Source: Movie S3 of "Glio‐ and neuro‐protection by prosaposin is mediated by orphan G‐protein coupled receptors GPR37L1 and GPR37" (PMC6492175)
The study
The authors use primary cultures of rat astrocytes and neurons to test whether prosaposin (PSAP) and the short peptide TX14(A), which mimics its neuroactive part, act through the orphan receptors GPR37L1 and GPR37, and what this does to cell movement, cAMP and survival under oxidative stress.

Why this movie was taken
It is one condition of a scratch wound assay. A monolayer of astrocytes from newborn (P2) Wistar rats was scratched with a dedicated device (gap 700–800 µm wide) and imaged in an IncuCyte system at hourly intervals. Culture medium contains serum, which carries PSAP; here PSAP was removed with antibody and magnetic beads, and 100 nM TX14(A) was added. No knock-down vector is mentioned for this movie. Companion movies show full medium, depleted medium alone, and depleted medium plus TX14(A) with knock-down or control vectors. Single panel, with no fluorescent marker described. The gold colouring appears to be a software overlay on cell-covered area, with grey as bare surface; the paper does not explain it. Printed clock: day 0, 0:00 to day 2, 0:00. Scale bar 200 µm; field 1.01 × 1.08 mm.

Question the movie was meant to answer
How do astrocytes bordering a scratch behave over two days in PSAP-depleted medium with TX14(A), and how does the cell-free area change, if at all?

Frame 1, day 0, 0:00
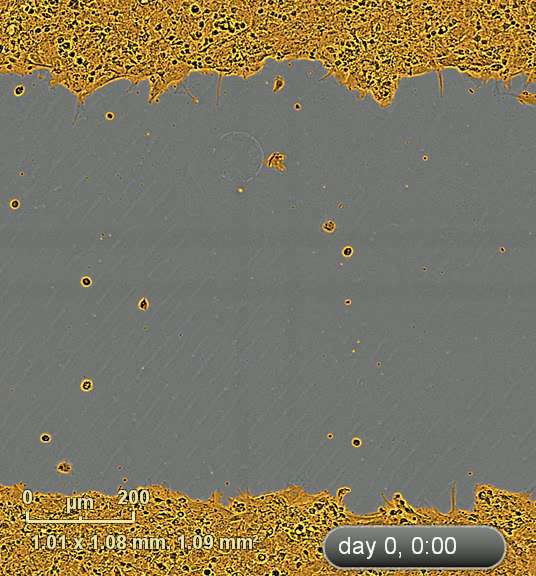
Two sheets of neonatal rat astrocytes face each other across a strip stripped bare by the scratch, and each now has a free edge where cells have lost neighbours on one side. In a confluent culture, contacts hold astrocytes in place. From other work, losing them lets border cells polarise through Cdc42 and Rac, reorient the centrosome and push protrusions into the space, while cells behind follow or divide. Serum PSAP could feed into this through GPR37L1 and GPR37, which are reported to couple to Gi/o and lower cAMP. Here PSAP has been removed and TX14(A) supplied, so the test is whether the peptide alone can support movement; only the companion movies can attribute any closure to it.

At time zero migration has not visibly begun. The gap is still about 750–800 µm wide, and the sheets behind it are dense and continuous. Their borders are ragged, with torn-looking lobes and a few thin spikes, probably strands or retraction fibres left by the scratch rather than new leading processes. Scattered rounded bodies and small clumps in the gap are probably dislodged cells and fragments; whether any are alive and can spread, a single frame cannot say.

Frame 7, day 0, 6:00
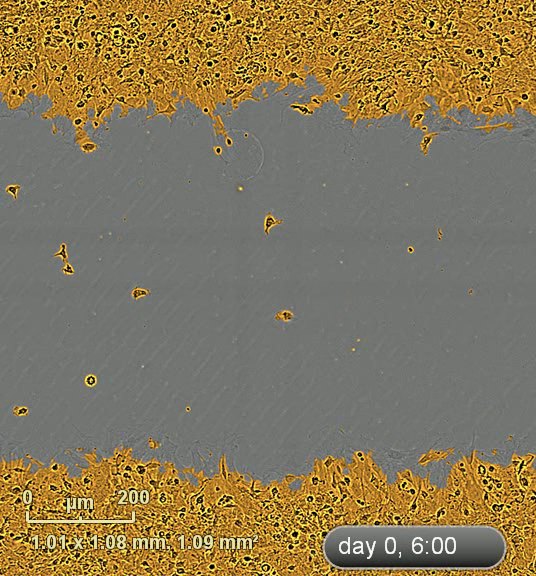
Both astrocyte sheets have polarised into the wound and begun to advance. Each border has moved roughly 50–70 µm in six hours (about 10 µm per hour), narrowing the gap to about 650 µm. Most of the torn-looking spikes disappeared early, supporting scratch remnants, and the notches in one border filled in. The edge cells then became larger and less crowded, and thin, veil-like lamellae now reach beyond the coloured area, so the overlay undercounts coverage. Rac-driven actin assembly probably pushes these sheets out; spreading and migration fit this early advance better than division at the edge.

Some isolated cells in the gap are alive: several attached, grew processes and wandered, while one stayed round. One spread cell rounded up at about three hours and was replaced by two adjoining cells, probably a division. Their small, branched form and wandering could mean microglia, common contaminants of such cultures. Cells clearly move without serum PSAP, but TX14(A)'s contribution needs the depleted-only control.

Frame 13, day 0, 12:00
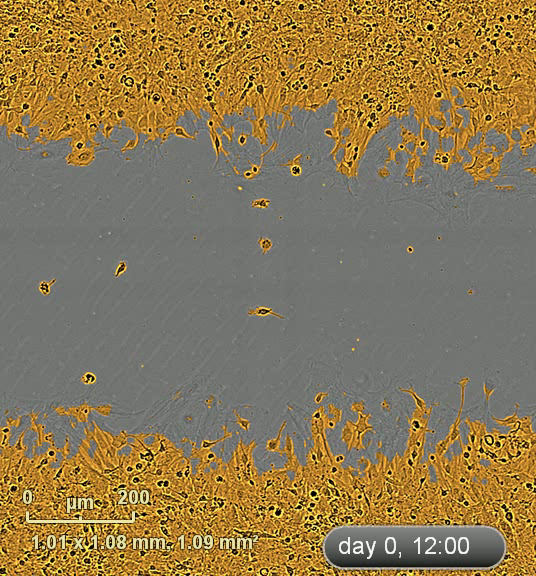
The astrocyte front is changing from a compact edge into a loose zone of elongated migrating cells. Very thin lamellae from the two sides now stand roughly 330–420 µm apart, with the thicker cells counted by the overlay about 480–560 µm apart. Smooth bare ground shrank by about 190 µm in these six hours, against about 130 µm in the first six, so the advance sped up; the dense sheets moved much less. Many border cells point long processes or whole columns into the wound, fitting sustained front–rear polarity, with actin protrusion ahead and myosin probably drawing bodies forward. Neighbours may be loosening their junctions, but many apparent holes contain textured, very thin lamellae, so spreading explains part of this pattern.

The small cells in the gap keep changing shape and direction without joining a front, which favours microglia over astrocytes. One became an adjoining pair within an hour, then two separate cells, probably another division. These cells add little coverage. In the depleted-only companion movie, the uncounted gap has narrowed by only about 55 µm by this time, against about 185 µm here, which fits a peptide effect on movement, though each condition is a single field.

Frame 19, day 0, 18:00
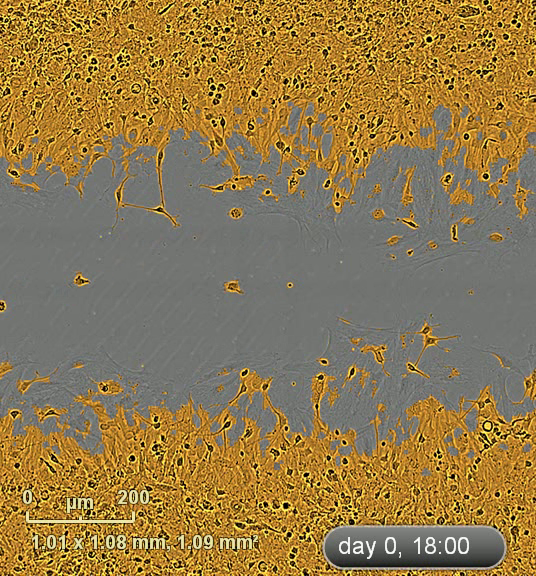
The leading astrocytes keep pulling ahead of their sheets, and the wound is now closing unevenly. At one end, thin fan-like lamellae from both borders have come within about 90–170 µm of each other; at the other end, bare substrate still spans roughly 290–330 µm. The lamellae gained about 80–95 µm per side at the faster end and only 45–60 µm at the slower one. Bare ground shrank by about 135 µm overall, less than in the previous six hours, so the advance continues but has eased. The dense sheets crept forward perhaps 30–40 µm. This fits thin, probably Rac-driven spreading ahead with followers lagging, and many compact bodies in the front zone probably sit in or on lamellae the overlay does not count.

Two cells moved out of one border from about 14:00 and by 17:00 trailed processes over 100 µm long, linked to each other. Such slender shapes suggest either strongly polarised astrocytes or contaminating glial precursors.

Some small gap cells now reach a front: one drifted to a border over several hours and rounded up there. If they are microglia, entry into a scratch fits other astrocyte–microglia cultures, where microglia populate the gap [PMC9462431].

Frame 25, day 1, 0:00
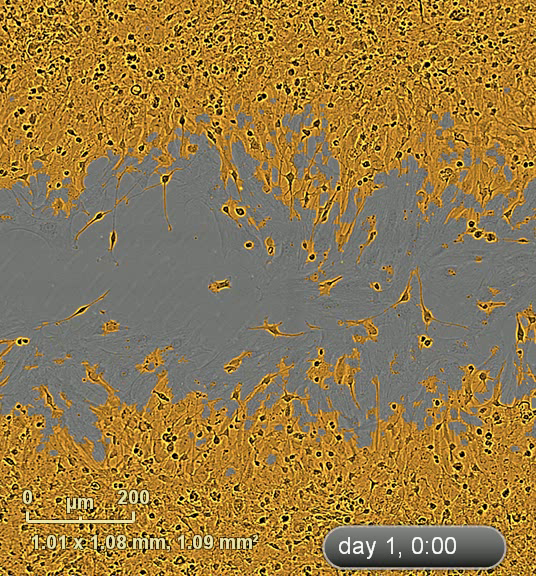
The two astrocyte fronts have met across almost half the wound. At the end that was closing faster, lamellae from opposite borders touched by about 20:00–21:00 and now form a thin, textured layer where bare substrate lay. A pocket within it, edged by curved, elongated cells at 21:00–23:00, has since largely filled. At the other end, roughly 140–220 µm still looks bare, as both fronts keep advancing there. Because the dense sheets moved little and the bridge is mostly uncounted by the overlay, spreading and forward migration probably explain this first cover better than division. In other epithelial and glial cultures, meeting cells stop protruding and build cadherin junctions; whether these do is not visible.

The slender cells repeatedly extend, separate and rejoin within an hour or two, and some bipolar ones now lie in the gap ahead of either sheet. That speed and shape strengthen the case for glial precursors, without proving it.

In single companion fields, the uncounted gap at this time is about 670 µm in depleted medium alone and 720 µm with the peptide but both receptors knocked down, against about 400 µm here and 390 µm in full medium. Closure at this pace therefore goes with the peptide and its proposed receptors.

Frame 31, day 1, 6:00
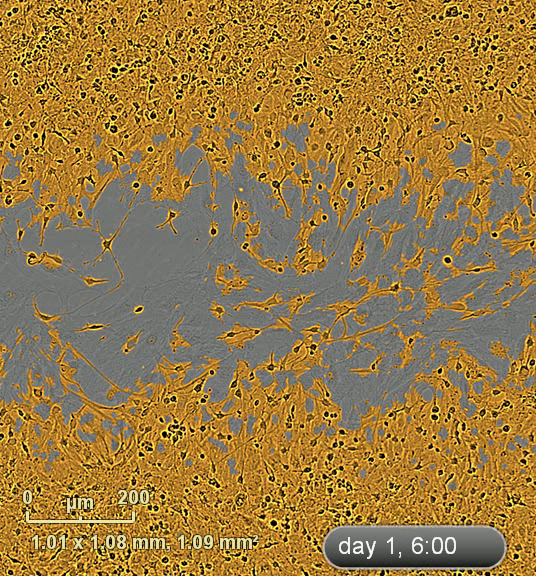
The wound is shifting from closing to consolidating where the fronts have met, while cells at the slower end keep migrating. Along the bridge, more bodies and processes now lie over the thin layer, and many run along the seam rather than across it. Contact inhibition of locomotion probably turns cells that meet head-on, and the layer beneath may guide them; slender cells riding on top could give the same pattern. Slender cells linked up along the seam by about 3:00, formed a chain by 4:00 and kept changing partners, so most of these links look temporary.

At the slower end, lamellae have narrowed the smooth bare area to a pocket roughly 100–150 µm across. A branched cell spans much of it with long processes, but this adds little coverage. Behind it, an older notch in one sheet has largely filled. Motility thus continues at 30 hours; denser cover could reflect arrivals, thickening or division. Compact cell bodies in the former gap are now far more numerous than a day earlier while the sheets behind have not thinned, so some cells must come from division or from beyond the field.

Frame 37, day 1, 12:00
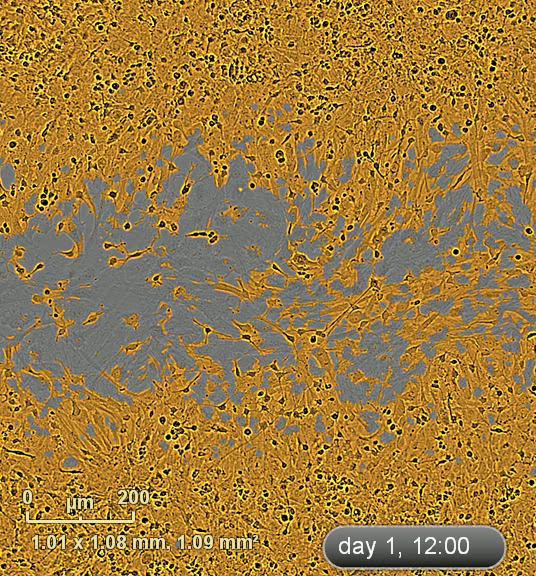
The astrocyte bridge is thickening along the seam, while the slower end changes from open wound to thin cover. From about 10:00, parallel, fibre-like cell bodies and processes filled in along the meeting line, and the overlay now counts much of this band. Crowding, alignment of meeting cells and actin bundles pulling on new adhesions could all contribute; added cells cannot be excluded.

At the slower end, lamellar texture has crept over much of the pocket, leaving only small patches that look smooth. The branched cell there drew in its long processes by about 11:00, and more short-processed cells now occupy the area. Nearby, compact cells left a stretch of bridge, exposing broad, flat lamellae: the overlay shrank there without the wound reopening.

Some slender links outlast the rest: one process over 100 µm long persisted from about 8:00 to 12:00. At the same time in depleted medium alone, lamellae have also crept well into the gap but the overlay still counts little of it, so the clearest difference here is the filling-in of the bridge.

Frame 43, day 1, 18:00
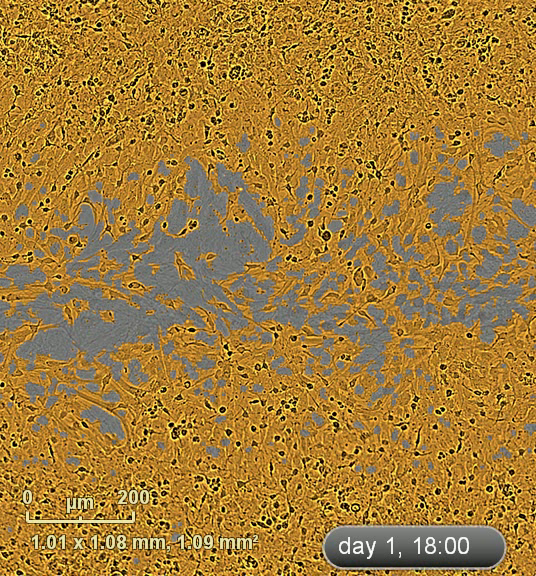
The astrocytes are filling in the thin cover at the slower end, so little clearly bare substrate remains. Lamellar texture spans nearly all of the last pocket, and from about 15:00 long, flat cells lined up along its seam, much as at the faster end. Denser cell cover also advanced from both sides, narrowing the uncounted strip there from roughly 300 to about 190 µm. Followers moving over lamellae and flat cells thickening probably both contribute; division is not excluded.

Where the fronts met first, the parallel band loosened from about 14:00 and was most open at 16:00, exposing broad, flat cells without reopening the wound. The cover directly beside it grew denser over the same hours as compact bodies gathered there. Cells and cell mass were therefore probably shifting sideways rather than being lost. A similar, small flat patch opened inside one sheet, edged by curved cells, probably through rearrangement or contraction.

The long slender link lasted until about 14:00; its cell then became a shorter, bipolar spindle. Motility persists at 42 hours with TX14(A).

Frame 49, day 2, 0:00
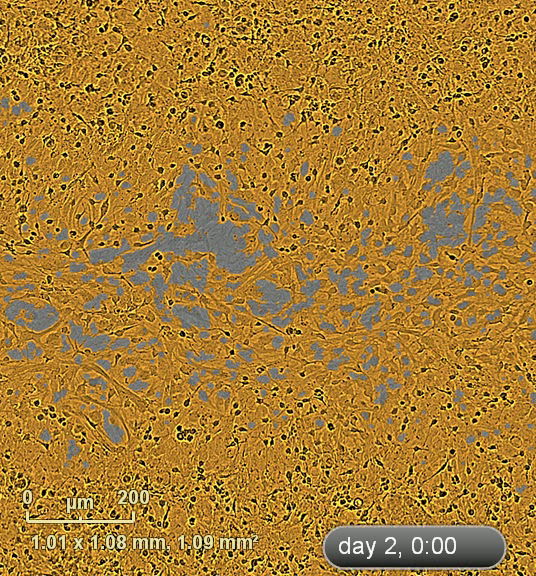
The two astrocyte sheets are now joined by nearly continuous cover, and the tissue is thickening and rearranging rather than closing a wound. At the slower end, the uncounted strip broke into patches as long, aligned cells spread along the seam, with about half of the filling after 22:00. Such rapid change over ground already bearing lamellae probably reflects flat cells thickening, and others moving over them, more than division. The largest remaining patch, roughly 150–190 µm across, is finely textured, unlike the smooth substrate at the start, so it looks like flat lamellae.

A cluster of small granular bodies appeared in the former pocket by 21:00, widened, then blended into the cover; blebbing, a dying cell or gathered small cells could explain it.

Where the fronts met first, the loosened band refilled, mostly by 20:00, without the wound having reopened. Astrocytes therefore bridged this wound within 48 hours in PSAP-depleted medium with TX14(A). The uncounted gap is down to about 105 µm on average, as in full medium, whereas the companion fields keep about 610 µm in depleted medium alone and 690 µm with the peptide but both receptors knocked down. A control vector leaves about 125 µm. One field per condition supports, without proving, a peptide effect that needs these receptors.

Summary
Scratching removes neighbours from the astrocytes at each border. From other work, such cells polarise through Cdc42 [PMC5869003] and Rac and push out actin-driven lamellae; nothing here reports those molecules. At 0:00 the two sheets faced each other across about 750–800 µm. By 6:00 edge cells had spread and advanced at roughly 10 µm per hour. By 12:00 compact borders had become loose zones of elongated cells led by very thin lamellae, about 330–420 µm apart. Lamellae closed bare ground fastest between 6:00 and 12:00. They touched at the faster end by about 20:00–21:00 on day 0 and bridged almost half the wound by day 1, 0:00. The slower end was thinly covered by about day 1, 12:00–18:00. Cells then aligned along the seam and cover thickened unevenly until day 2, 0:00. Dense sheets lagged behind, so spreading and migration probably explain the first cover. Compact cell bodies in the former gap rose from a handful to well over a hundred while the sheets did not thin, so division or arrivals from beyond the field also supplied cells.

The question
Border astrocytes stayed motile in PSAP-depleted medium with TX14(A): they spread, elongated into the gap, met and formed nearly continuous cover within 48 hours. The uncounted gap averaged about 750 µm at 0:00, 565 at 12:00, 400 at day 1, 0:00 and 105 at day 2, 0:00; truly smooth substrate had almost gone by day 1, 12:00. The companion fields, measured the same way, end at about 105 µm in full medium, 610 in depleted medium alone, 690 with TX14(A) but both receptors knocked down, and 125 with a control vector. This pattern fits TX14(A) restoring closure through GPR37L1 and/or GPR37. It rests on one field per condition, does not separate the two receptors, and reports no cAMP. Other groups, using null mice, did not confirm prosaptide signalling through these receptors [PMC9025225].

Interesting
1. Thin lamellae bridge the wound before thicker cell bodies fill it. In depleted medium alone, lamellae also spread, more slowly, and leave little smooth ground by 48 hours, yet the overlay gap stays about 610 µm. Lost PSAP signalling may therefore slow spreading but hit filling harder, and overlay-based closure would mix the two. I am fairly confident of this sequence, less of its cause. Membrane-labelled astrocytes, Rac inhibition and a proliferation block could separate the steps.

2. Small branched cells wander and probably divide in the gap, while slender cells repeatedly extend, link and separate. They may be microglia, which populate scratches in other mixed cultures [PMC9462431], and glial precursors; either could respond to the peptide or influence astrocytes. Compact bodies accumulate in the gap here but hardly at all in the depleted-only and knock-down fields, where those in one sheet even became fewer, so supply or survival may differ as well as motility. I am confident of the behaviour, unsure of identity. Staining for Iba1, GFAP and Olig2, division and death markers, and microglia depletion would test this.

3. Cells align along the seam, yet part of the band loosens from about day 1, 14:00, is most open at 16:00 and has mostly refilled by 20:00, while cover beside it thickens. Contact inhibition, shifting adhesion or contractility could explain this; the mechanism is a guess. N-cadherin and actin imaging, with myosin inhibition after contact, could test it.

